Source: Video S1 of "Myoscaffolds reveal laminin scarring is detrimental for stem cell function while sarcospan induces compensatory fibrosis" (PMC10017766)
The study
The authors strip the cells from thin sections of mouse quadriceps muscle on the slide with SDS, leaving an acellular extracellular matrix (a "myoscaffold"). They seed cells on scaffolds from healthy and dystrophic (mdx) mice to test how cells and matrix affect each other.

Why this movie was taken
It is the wild-type scaffold in a live-imaging set that also includes mdx scaffolds. The cells are human skeletal muscle progenitor cells (SMPCs) made from the induced pluripotent stem cell line WTC-11, carrying a constitutive red fluorescent protein at the plasma membrane (red). The scaffold was labelled before seeding with a pan-laminin antibody (green; colour inferred), marking the laminin of the basement membrane that surrounded each muscle fibre, now removed. Single panel, spinning disc confocal; z-stacks were acquired, but whether a projection is shown is not stated. Imaging began immediately after seeding, every 10 min; the printed clock runs from 0 to about 14 h 30 min. Scale bar 100 µm. Two white arrows mark places chosen by the authors.

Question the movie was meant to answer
How do the progenitor cells behave on a healthy muscle matrix, and does the laminin network change in shape or brightness while they are on it?

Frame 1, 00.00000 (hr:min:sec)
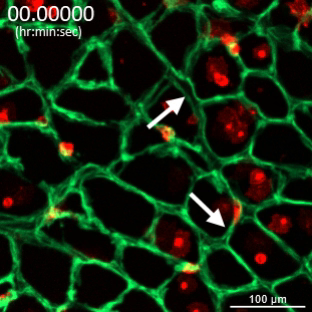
The green network is the laminin left behind when the muscle fibres were stripped out. Each closed outline is the basement membrane of one fibre cut across, and where neighbouring sheets separate, the interstitial space shows between them. In living muscle, laminin-211 anchors the fibre through dystroglycan and α7β1 integrin, and satellite cells lie against its inner face. Progenitors carry laminin-binding receptors too, so the scaffold probably offers them both adhesion and guidance. The experiment asks whether they use it this way, and whether their pulling or proteases alter the laminin in return.

At the start the SMPCs are scattered, mostly single, and in two situations. Many sit inside the emptied fibre profiles, where a compact, bright membrane-labelled body is often surrounded by a dim, broad skirt. This is probably a thin lamella from early spreading on the slide, though out-of-focus membrane could look similar. Others already touch laminin: the cell just above the lower arrow's tip lies flattened along the wall, and several compact cells overlap bright laminin at wall junctions. Few cells are strongly elongated, which fits recent seeding. The laminin is largely continuous, with some frayed or open stretches already present, so those gaps cannot be credited to later cell activity.

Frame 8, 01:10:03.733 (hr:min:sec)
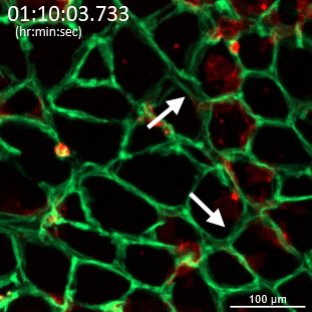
Over the first 70 minutes the progenitors flatten quickly and then engage the laminin, and at both arrows the laminin already changes. Most compact bodies inside the fibre profiles have thinned within 20–40 minutes while their dim skirts widened, which supports reading those skirts as lamellae, probably driven by Rac/Arp2/3 actin. Spreading then largely stops at the basement membrane: in the large round profile right of centre, membrane concentrates along one wall. The profile itself turns from round to polygonal as its walls straighten, so traction as well as simple obstruction is likely.

At the upper arrow, a small cell on the wall climbs it toward the tip between 20 and 70 minutes. As it passes, the crisp laminin sheet shifts roughly 10 µm toward the round profiles, and the strand above it loses its bright join with the cross-wall. Above the lower arrow's tip, the wall-hugging cell straightens into a taut band across the curve, then contracts to a compact spot while another process lies along the wall above. The wall there moves about 10 µm outward and becomes a broader, dimmer band. Its outward direction is not what that cell's inward pull would give, so release of tension or pull from the other face fits better.

A few cells, such as the round one at a free laminin end left of centre, have not spread. The rest of the network keeps its layout with slight dimming. Sheets splitting or tilting flat would explain the changes at the arrows; proteolysis is not shown.

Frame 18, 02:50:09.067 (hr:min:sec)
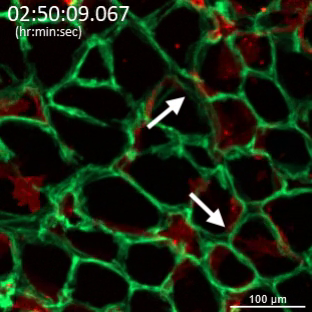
The progenitors have shifted from spreading to migrating, with laminin serving as both track and anchor. The round cell at the free laminin end was late rather than unable to spread: it enlarges by 01:30, stretches along the strand by 01:40, and bridges to the neighbouring wall by 02:00. It then fans into the open, frayed profile, its tail held at the laminin tip until about 02:30 before releasing. That is roughly 75 µm in 80 minutes, probably by lamellar protrusion, myosin contraction and adhesion turnover. It travels through an existing gap, so no matrix digestion is needed.

Others line the walls: thin membrane follows the arched strands near the upper arrow, and cells hug the inside of profiles near the lower arrow.

Traction is now better supported. Around the small triangular profile below the migrating cell, laminin crumples and the opening narrows as a cell occupies it. At the upper arrow, membrane moves onto the wall just below the tip. By 02:00 that wall stands about 13 µm from its starting place, and its peak brightness falls by roughly a third while the laminin summed across it falls only about a tenth. At the lower-left edge, walls bordering spreading cells loosen into a mesh beside a gathering, mottled laminin clump. Broadening, tilting and bunching therefore explain these changes better than loss, though focus may contribute.

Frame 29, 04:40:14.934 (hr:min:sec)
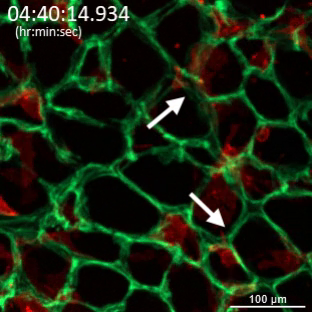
The progenitors are now visibly reshaping the laminin, and the timing ties the deformation to their contacts. In the triangular profile at upper left, faint membrane lines one side from about 03:40 to 04:00. As it slides to the base between 04:30 and 04:40, the base buckles and the lumen shrinks by roughly a quarter. In the oval profile below the lower arrow's tip, the straight right wall starts to lean inward by 03:40 and folds sharply between 04:00 and 04:20 as the cell reaches across. By 04:40, when the cell has compacted against the top, the wall has already straightened, though it still sits inward of its original line. Actomyosin tension passed through laminin-binding receptors probably does this. Above that arrow, one cell spreads to fill its profile while other membranes converge on the upper junction, where laminin strands gather into a dense knot, more like bundling than loss.

Laminin also serves as a fast track. Near the upper arrow, a short spindle climbs the fine strands from 04:20 and reaches the wall beyond them by 04:40, about 60 µm in 20 minutes if it is one cell, leaving the strands in place.

Walls still confine other cells: in the large profile to the right, one extends across the lumen, then withdraws toward the far corner. One cell has stayed rounded since 03:30; mitosis or weak adhesion are possible, but no division is seen.

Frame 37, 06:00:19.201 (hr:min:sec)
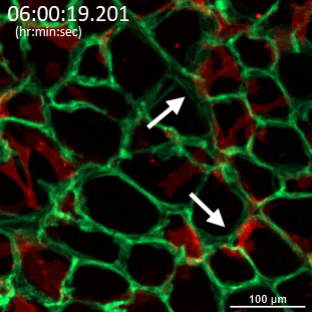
The laminin is proving elastic: walls deform under progenitor traction and largely recover when the load moves. At the upper-left triangular profile, membrane appears beneath the buckled base at 04:50–05:00, just as it leaves the lumen above, probably a cell passing across that wall. The base straightens and the lumen regains its area by about 05:20. Below the lower arrow, the oval profile's wall dents once more at 05:10 and has rounded out by 05:40–05:50. The dense knot above that arrow loosens as its cells disperse. All this supports reversible bending and bundling and argues against digestion there.

In the frayed left profile, cells gather on a thin laminin strand between 05:10 and 05:30 and align along it, then thin into taut spindles. The strand's stub, drawn toward them earlier, swings back by 05:50; release or breakage would both fit. A neighbouring cell reaches a free laminin end by 05:50 and bridges to the opposite arch by 06:00.

A second wall is also passed. Membrane concentrates at the junction below the lower arrow at 05:30, already showing on both faces, then lies mainly in the adjacent profile by 06:00, probably one cell climbing over or squeezing past.

The long-rounded cell loses its shape around 05:30, but no daughter pair is resolved.

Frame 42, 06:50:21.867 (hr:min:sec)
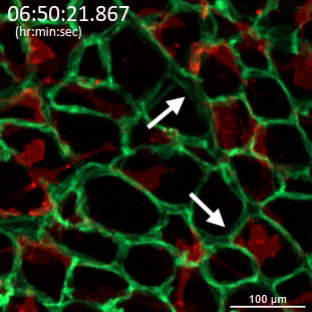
The progenitors are exploring beyond their laminin supports, probably feeling for new anchorage. In the frayed profile, the cell that bridged the gap falls back to the arch by 06:10. It then re-extends past the free laminin end as a spindle. From 06:30 to 06:50 its leading process advances roughly 40 µm into the neighbouring empty lumen, its tip broad at 06:40 and then thin. Actin-driven protrusion probably does this, on the slide or unlabelled residual matrix, so laminin contact is not needed at every point. The taut spindles beside it merge into a broad mass by 06:20, then separate; one becomes polygonal in the lumen while others line the wall.

Below the lower arrow, the cell at the junction spreads into the right-hand profile by 06:20, and the oval profile's wall now follows it. The wall kinks near the junction at 06:00, and from 06:10 it bulges outward toward the cell, remaining bowed at 06:50. The same wall that was pulled inward from one face is probably now being pulled the other way. Conversely, the wavy strand below the triangular profile straightens as a cell spreads beside it, probably under tension. The laminin keeps its layout, without clear loss.

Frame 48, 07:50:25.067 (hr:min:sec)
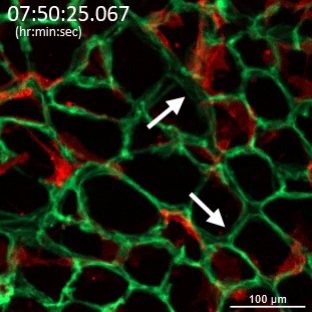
The progenitors are giving up much of their spread in the open lumens and regrouping on laminin walls and corners, probably because adhesion there holds better than on the slide. The exploratory spindle from the frayed profile has failed to hold: it shortens by 07:10, and by 07:20 membrane spans the profile and runs along the arch. Between 07:30 and 07:40 this mass contracts abruptly onto the arch, trailing thin tails toward its former contacts, as expected when actomyosin shortens a cell before its rear releases. Several cells overlap here, so identities are uncertain. A separate lamella appears beside the free laminin end.

The cell in the large central lumen likewise withdraws to the arch junction. Below the lower arrow, the junction cell elongates upward along the wall by 07:30–07:50, while its neighbour moves into a far corner.

A dim lamella enters the upper-left triangular profile from 07:20, and as it fills the lumen the side walls close in, cutting the open area from about 1200 to 700 µm² by 07:50. Traction again fits. The frayed stub reappears at 07:00 as cells leave and then holds position, with a faint thread still attached, which favours elastic displacement over digestion.

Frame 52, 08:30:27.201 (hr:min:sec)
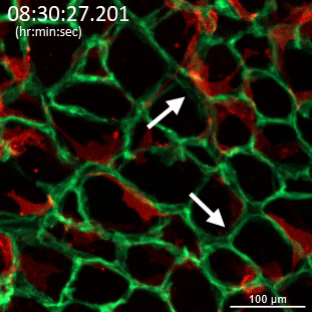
The progenitors are disengaging from one another and travelling along laminin. The contracted mass on the arch was overlapping cells, not one cell: by 08:00 it parts into two. One crawls back along the frayed strand to the far wall and ruffles there. The other crosses the open lumen trailing a straight thread to its former contact, a retraction fibre held by a late-releasing adhesion. The thread fades by 08:20, and by 08:30 the cell has re-spread onto the arch's base.

Below, the junction cell passes into the large oval profile between 08:00 and 08:10. It elongates along the wall and then fans into the lumen, moving roughly 60 µm in 40 minutes. A slender process also follows the fine strands beside the upper arrow from 08:10.

One basement membrane is being reshaped: while a cell occupies the upper-left triangular profile, its left wall splits at 08:00–08:10, a bright inner sheet pulling off the corner and leaving a broad, dimmer layer outside. The lumen falls to about 600 µm², roughly half its area an hour earlier. Traction peeling apart stacked sheets fits best; local proteolysis is not excluded, but no laminin is seen to vanish. Elsewhere the network holds.

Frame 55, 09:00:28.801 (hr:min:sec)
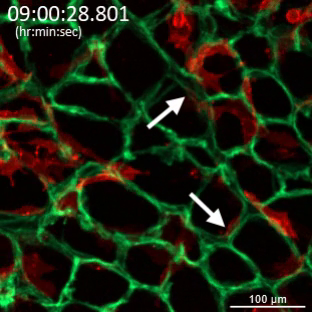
The progenitors are circulating around the laminin, spreading into a lumen and then pulling back onto a wall. The cell in the large oval profile fans out at 08:40, but reverses toward the arch by 08:50 and lies as a thin, taut band along it by 09:00. Stronger adhesion to laminin than to the lumen floor, with myosin contraction, would explain this collapse within 10 minutes.

In the frayed profile, membrane reconnects the strand to the arch by 08:40 and broadens there by 09:00. Membrane also overlies the wall of the small neighbouring profile at 08:40 and fills it by 09:00. A cell probably crossed that wall, though the one fading from the profile below is another candidate.

Near the upper arrow, the slender process withdraws between 08:50 and 09:00, leaving its fine laminin strands in place, so that contact was not destructive. Beyond it, a cell wraps the inside of a profile as a near-ring. The upper-left triangular profile stays narrowed, its right wall bowed inward by 09:00 while membrane remains inside, so sustained traction is still a sufficient explanation.

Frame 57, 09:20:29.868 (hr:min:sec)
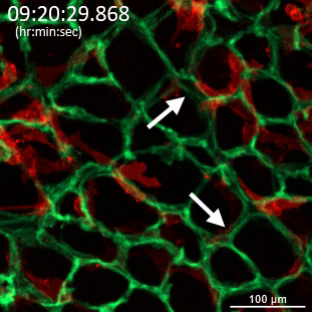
The progenitors keep circulating around laminin profiles, probably by protruding along one wall while releasing another. The near-ring cell beyond the upper arrow shows this well: it shifts from the upper-left of its profile to the lower and right walls within 20 minutes, leaving the vacated laminin intact.

On the arch, the taut band persists at 09:10. By 09:20 the arch is bare, with membrane on the next wall stretch, while a broad lobed lamella advances into the central lumen from the same junction. The frayed-profile bridge parts at 09:10 and reconnects by 09:20, so these contacts turn over within minutes. Membrane flanks both sides of the small profile's wall, supporting a crossing there, though two cells could also explain it.

Right of the lower arrow, a cell swings onto the adjoining laminin wall, which shifts roughly 10 µm toward it between 09:10 and 09:20, consistent with traction. A process also returns to the fine strands at the upper arrow, and they persist. No new laminin loss is clear.

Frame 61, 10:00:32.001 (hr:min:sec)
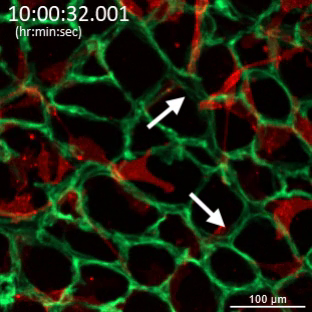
The progenitors are switching from hugging walls to stretching between laminin anchor points, probably because myosin tension along aligned actin pulls the cell straight once both ends grip. Beyond the upper arrow, the near-ring cell lets go of its lower-left wall by 09:30. By 10:00 membrane forms a straight band of about 150 µm across several walls, long enough that two cells may contribute. Below it, a process along a wall thins to a taut thread reaching the next junction. Another cell narrows from a broad mass into a spindle along the wall leading down to the upper arrow's junction.

In the central lumen, the lamella anchored at the arch junction has forked into two competing fronts.

In the frayed profile, a cell fans between the strand tip and the arch, trailing a thread, probably a retraction fibre. The tip now looks splayed and drawn about 15 µm toward the arch, with a dimmer stretch behind it. Traction-driven stretching fits best, but focus or local damage is possible; recoil would help decide. Elsewhere the laminin holds.

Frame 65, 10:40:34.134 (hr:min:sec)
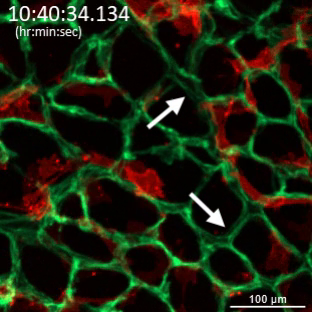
The progenitors are migrating by sending a process to a new laminin anchor and then moving the cell body after it. The taut thread below the straight band proves to be such a leading process: by 10:20 membrane thickens along its path, and by 10:40 the cell lines the top and side of that profile. The band breaks into separate masses, supporting the idea of more than one cell.

Right of the lower arrow, a spread cell grips the junction at 10:10, pushes into the profile above by 10:30, and by 10:40 bends around the corner as a narrow band. The laminin persists, but the wall it now lines flattens and shifts roughly 10 µm toward it, probably under traction.

In the central lumen, the fork merges into one lamella that compacts against the wall. The spindle above the upper arrow also retracts, between 10:20 and 10:40.

The small profile beside the arch empties with its walls intact. The frayed strand looks continuous again, arguing against lasting damage, though its tip shows no clear recoil.

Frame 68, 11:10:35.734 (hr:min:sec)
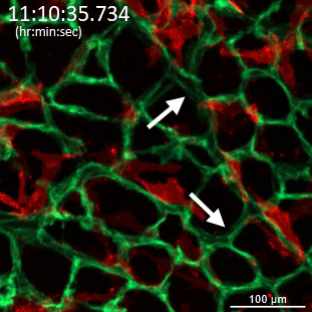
The progenitors are crossing laminin walls and using both faces of the same basement membrane. Right of the lower arrow, the cell bent around the corner fans past the horizontal wall into the profile below by 10:50, trailing a thin thread along its old path. By 11:10 it has become an elongated body about 80 µm long, pressed against the oblique wall, probably as protrusion aligned with that adhesive surface and its rear released. A second cell narrows along the wall's opposite face. The wall between them bows slightly at 11:00 but looks nearly straight by 11:10, so any deformation is small and reversible. Above, another cell extends down the route just vacated.

In the central lumen, the compacted lamella re-spreads along the wall by 11:00, then forks again as membrane appears beyond the junction near the lower arrow's tail, probably another crossing.

The fine strands by the upper arrow persist after membrane leaves them. The upper-left triangular profile stays well below its starting area, its left wall still a double layer, so that deformation has not recovered after three hours.

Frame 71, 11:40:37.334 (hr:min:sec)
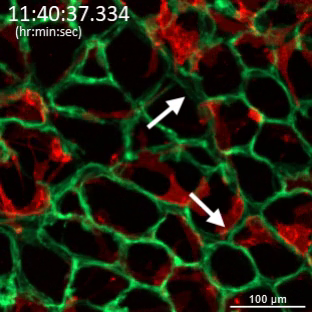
The progenitors are squeezing past laminin junctions without visibly opening them. The narrowed cell above the lower arrow sends a thin process around the junction into the arrow's profile by 11:20, strings out along the wall at 11:30, and by 11:40 has re-spread on the lumen's right wall. Its body moves roughly 50 µm, probably by anchoring at the front before myosin pulls in the rear.

The membranes on either side of the oblique wall are separate cells: one withdraws to the lower corner, the other fans into the opposite upper corner, and the wall stays straight. The upper wall, flattened earlier, arches again by 11:30 as its cell leaves, favouring elastic recoil.

Below the triangular profile, membrane extends from the junction along the thin, faint end of the laminin partition, lining it by 11:40. In the frayed profile, a cell compacts onto the laminin tip, leaving taut threads, probably retraction fibres. The laminin signal at the tip does not measurably change under the cell, so there is no sign of damage there.

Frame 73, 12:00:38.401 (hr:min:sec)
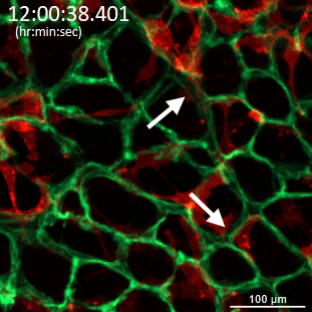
The progenitors are turning broad contacts into tension-bearing ones, and the laminin again moves with them. In the frayed profile, the compact cell leaves the laminin tip and follows the strand back to the upper wall by 11:50. By 12:00 membrane lies beneath that wall and fans into the lumen. The vacated tip remains splayed with its laminin signal intact, so digestion is not supported. The wall above, sagging at 11:40, arches about 10 µm upward by 12:00, by recoil or by traction from cells on its two faces. Below, a taut process briefly overshoots the lower wall, then withdraws.

Above the upper arrow, a broad cell mass opens into two bands along opposite walls that converge on a junction, probably as myosin contracts between adhesions.

At the lower arrow, membrane leaves the right wall, while a band bridges the upper-left wall to the upper junction. The vacated laminin is intact. In the central lumen, the lamella thins to a thread while its other end overlies the frayed laminin sheet at the top of the lumen; that sheet is little brighter than before, so the cell mainly covers it rather than gathering it.

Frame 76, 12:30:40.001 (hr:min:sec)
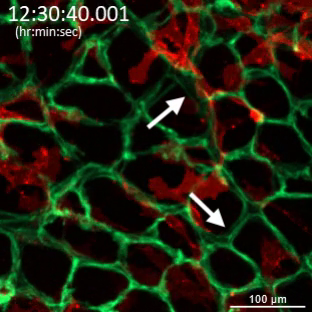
The progenitors are exchanging taut bridges for new lamellae, probably as myosin-held contacts release and Rac/Arp2/3-driven protrusion restarts. In the central lumen, the thread withdraws by 12:10, but the band at the lower arrow then sends a lobed lamella back there, advancing about 35 µm by 12:30 while still gripping the upper junction. Laminin is faint beneath it, so whether it crosses a wall or uses an opening is unclear. Beside it, membrane flattens into a thin crescent along the left wall, probably another cell.

Right of the lower arrow, a cell leaves its upper-left corner and crosses roughly 50 µm of lumen, leaving the vacated laminin intact. Below the upper arrow, a cell spanning another lumen collapses onto its left wall by 12:20.

Below the triangular profile, the process along the partition's thin end retracts onto its thicker part by 12:10. Membrane still overlies the frayed laminin sheet above the central lumen after the thread releases, so that contact outlasts the tension.

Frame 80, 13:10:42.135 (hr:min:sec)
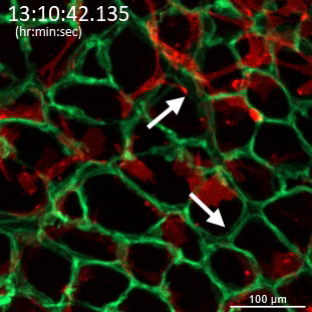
The progenitors are pulling broad lamellae into thin, branched shapes held at laminin contacts, probably because myosin contraction outpaces adhesion release. Left of the upper arrow, a cell spreads into the lumen by 12:50, compacts toward the fine strands by 13:00, and by 13:10 is drawn between a thread to the wall above, the lower junction and a bright-tipped process near the arrow's tip. The strands survive this renewed contact. In the round profile beyond, another lamella narrows into a straight band across the lumen.

In the central lumen, the advancing lamella nearly reaches the arch junction by 12:50, but by 13:00 two masses occupy its ends. Separation of overlapping cells seems likelier than division, since no rounding preceded it. Most membrane leaves the frayed laminin sheet above, which keeps its shape.

In the frayed profile, membrane covers the laminin tip again and fans beyond it. The upper-left triangular profile is now nearly free of membrane, yet its lumen is still about 30% smaller than at the start and its left wall remains doubled. This favours lasting rearrangement of laminin there over continuing pull. Elsewhere, vacated walls remain intact.

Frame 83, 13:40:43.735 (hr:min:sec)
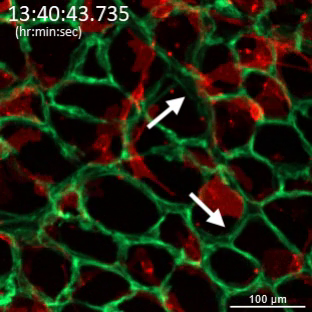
The progenitors are re-spreading from tension-bearing shapes into new lamellae, probably as old adhesions release and actin protrusion resumes elsewhere. At the upper arrow, the bright-tipped process retracts by 13:20. Its cell gathers left of the fine strands by 13:30, then by 13:40 stretches down to the junction below with a lamella fanned at its upper end; the strands survive again. Membrane also leaves the thick wall above, exposing intact laminin, while the straight band beyond it widens into a lamella between 13:30 and 13:40.

The two central-lumen masses now behave as separate cells. One advances steadily into the lower arrow's profile, reaching its right wall and leaving most of the central lumen. The other stays compact until 13:30, then by 13:40 sends a thin process roughly 50 µm beside the arch.

In the frayed profile, cells leave the laminin tip by 13:40. The tip remains visible, favouring masking over digestion, though still splayed. Membrane meanwhile fills the small profile beside the arch without visibly distorting its walls.

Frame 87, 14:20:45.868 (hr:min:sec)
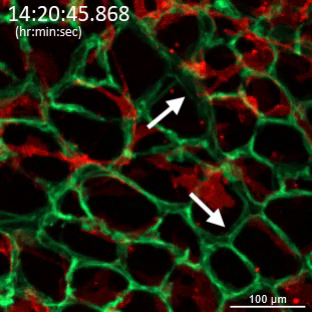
The progenitors are lengthening into chains along laminin, probably as protrusion finds new anchors while myosin keeps older contacts taut. In the frayed profile, a broad mass narrows into a band by 13:50. Meanwhile, membrane beside the laminin partition gathers at the arch junction and spreads along the arch. The two fronts meet near the laminin tip by 14:10, forming a span of roughly 150 µm by 14:20, probably several overlapping cells; fusion is not shown.

Left of the upper arrow, the upper lamella pulls away by 13:50, leaving a thread, while the lower body extends along the wall to the triangular profile's base by 14:20. Two separating cells or one stretched cell would fit.

The lower arrow's cell withdraws from the right wall and spreads back toward the central lumen. The small profile beside the arch empties with its walls intact.

After 14 hours the network's layout persists, although its laminin signal is about a fifth lower than at the start. The fading was gradual and fastest in the first four hours, before cells covered most of their present area, so bleaching or antibody loss fits better than digestion.

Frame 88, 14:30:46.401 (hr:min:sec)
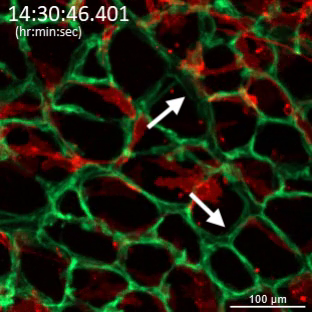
The progenitors end the movie still pulling apart and re-extending, with the laminin framework standing around them. Left of the upper arrow, the stretched shape resolves into two spindles on neighbouring wall stretches. One shortens below the triangular profile's base after its thread to the wall above releases, and the other lines the wall down to the junction. Two separating cells therefore fit better than one, probably as myosin contraction broke their shared span.

The lower arrow's cell retreats roughly 15 µm from the right while a process advances about 25 µm into the central lumen. A thin laminin line now shows across the membrane between them, favouring passage over or past a wall rather than through a wide opening, though overlapping cells remain possible.

In the frayed profile, the chain holds but fans into the lumen below. The fine strands at the upper arrow and the vacated walls persist. After 14.5 hours, the healthy matrix appears to guide and anchor these cells while bending under them. Its signal has faded by about a fifth overall, and some walls, at both arrows and around the triangular profile, end broader or displaced, but no wall has clearly been removed.

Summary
The scaffold's laminin outlines emptied muscle-fibre profiles, and the progenitors use it as anchor, track and partial barrier. They flattened within 20–40 minutes. By 02:00–02:50 they were migrating along strands and across lumens. They then cycled between broad lamellae and taut, wall-bound shapes, often within 10–20 minutes, probably as actin protrusion alternated with myosin contraction and adhesion release. The area covered by membrane signal roughly tripled.

Contact bent the laminin. The oval profile below the lower arrow folded inward at 04:00–04:20, rounded out by 05:40–05:50, then bulged the other way once a cell sat on its far side (06:10–06:50). The triangular profile's base buckled at 04:30–04:40 and recovered by 05:20. From about 04:50 membrane also appeared on the far side of walls, suggesting crossings. Spans of about 150 µm, probably several cells, formed at 10:00 and 14:20.

Not everything recovered. At both arrows, walls shifted about 10 µm or more and broadened within the first one to two hours and stayed so. The triangular profile narrowed again from 07:20 as a cell filled it, its left wall split at 08:00–08:10, and it remained about a third smaller to the end. The partition below it had a thin, faint end throughout.

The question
Partly answered. The cells spread, migrate and repeatedly grip and release the healthy matrix. Laminin shape changes locally: many deformations reverse within an hour or two, while a few, at the arrows, the triangular profile and a clump that gathered at the lower-left edge during the first hours, last to 14:30. Laminin brightness falls about a fifth overall, mostly in the first four hours. A companion mdx movie of equal length fades by about the same fraction, so bleaching or antibody loss is likelier than digestion of this scaffold. Below the upper arrow, the wall's peak dimmed by roughly a third by 02:20, but the laminin summed across it fell only about a tenth, which points to broadening or tilt. The movie has no cell-free control and cannot exclude local proteolysis.

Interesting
1. Laminin walls deform and recover, and one wall was pulled in opposite directions as cells changed faces. Healthy basement membrane may be an elastic load-bearing sheet. I am confident of the deformation, less so of the mechanism. Blebbistatin, laser release of single cells and cell-free scaffolds would test it.

2. Progenitors seem to change profiles without opening a visible hole (04:40–05:00, 05:30–06:00, 11:10–11:40). They may climb over the thin section or squeeze through gaps. Confidence is moderate, because overlapping cells could mimic crossing. Sparse two-colour labelling with full z-stacks, with and without protease inhibitors, would distinguish the routes.

3. Some laminin is lastingly rearranged where cells have been: broadened walls at the arrows, a split wall at the triangular profile, a clump at the lower-left edge. Cells could be peeling apart or bunching stacked sheets beyond their elastic limit. Confidence is moderate for the change, low for the cause. Z-integrated intensity against cell-free controls, blocking α6β1/α7β1 integrins or dystroglycan, inhibiting metalloproteinases, and re-staining laminin afterwards would separate redistribution from loss or bleaching.

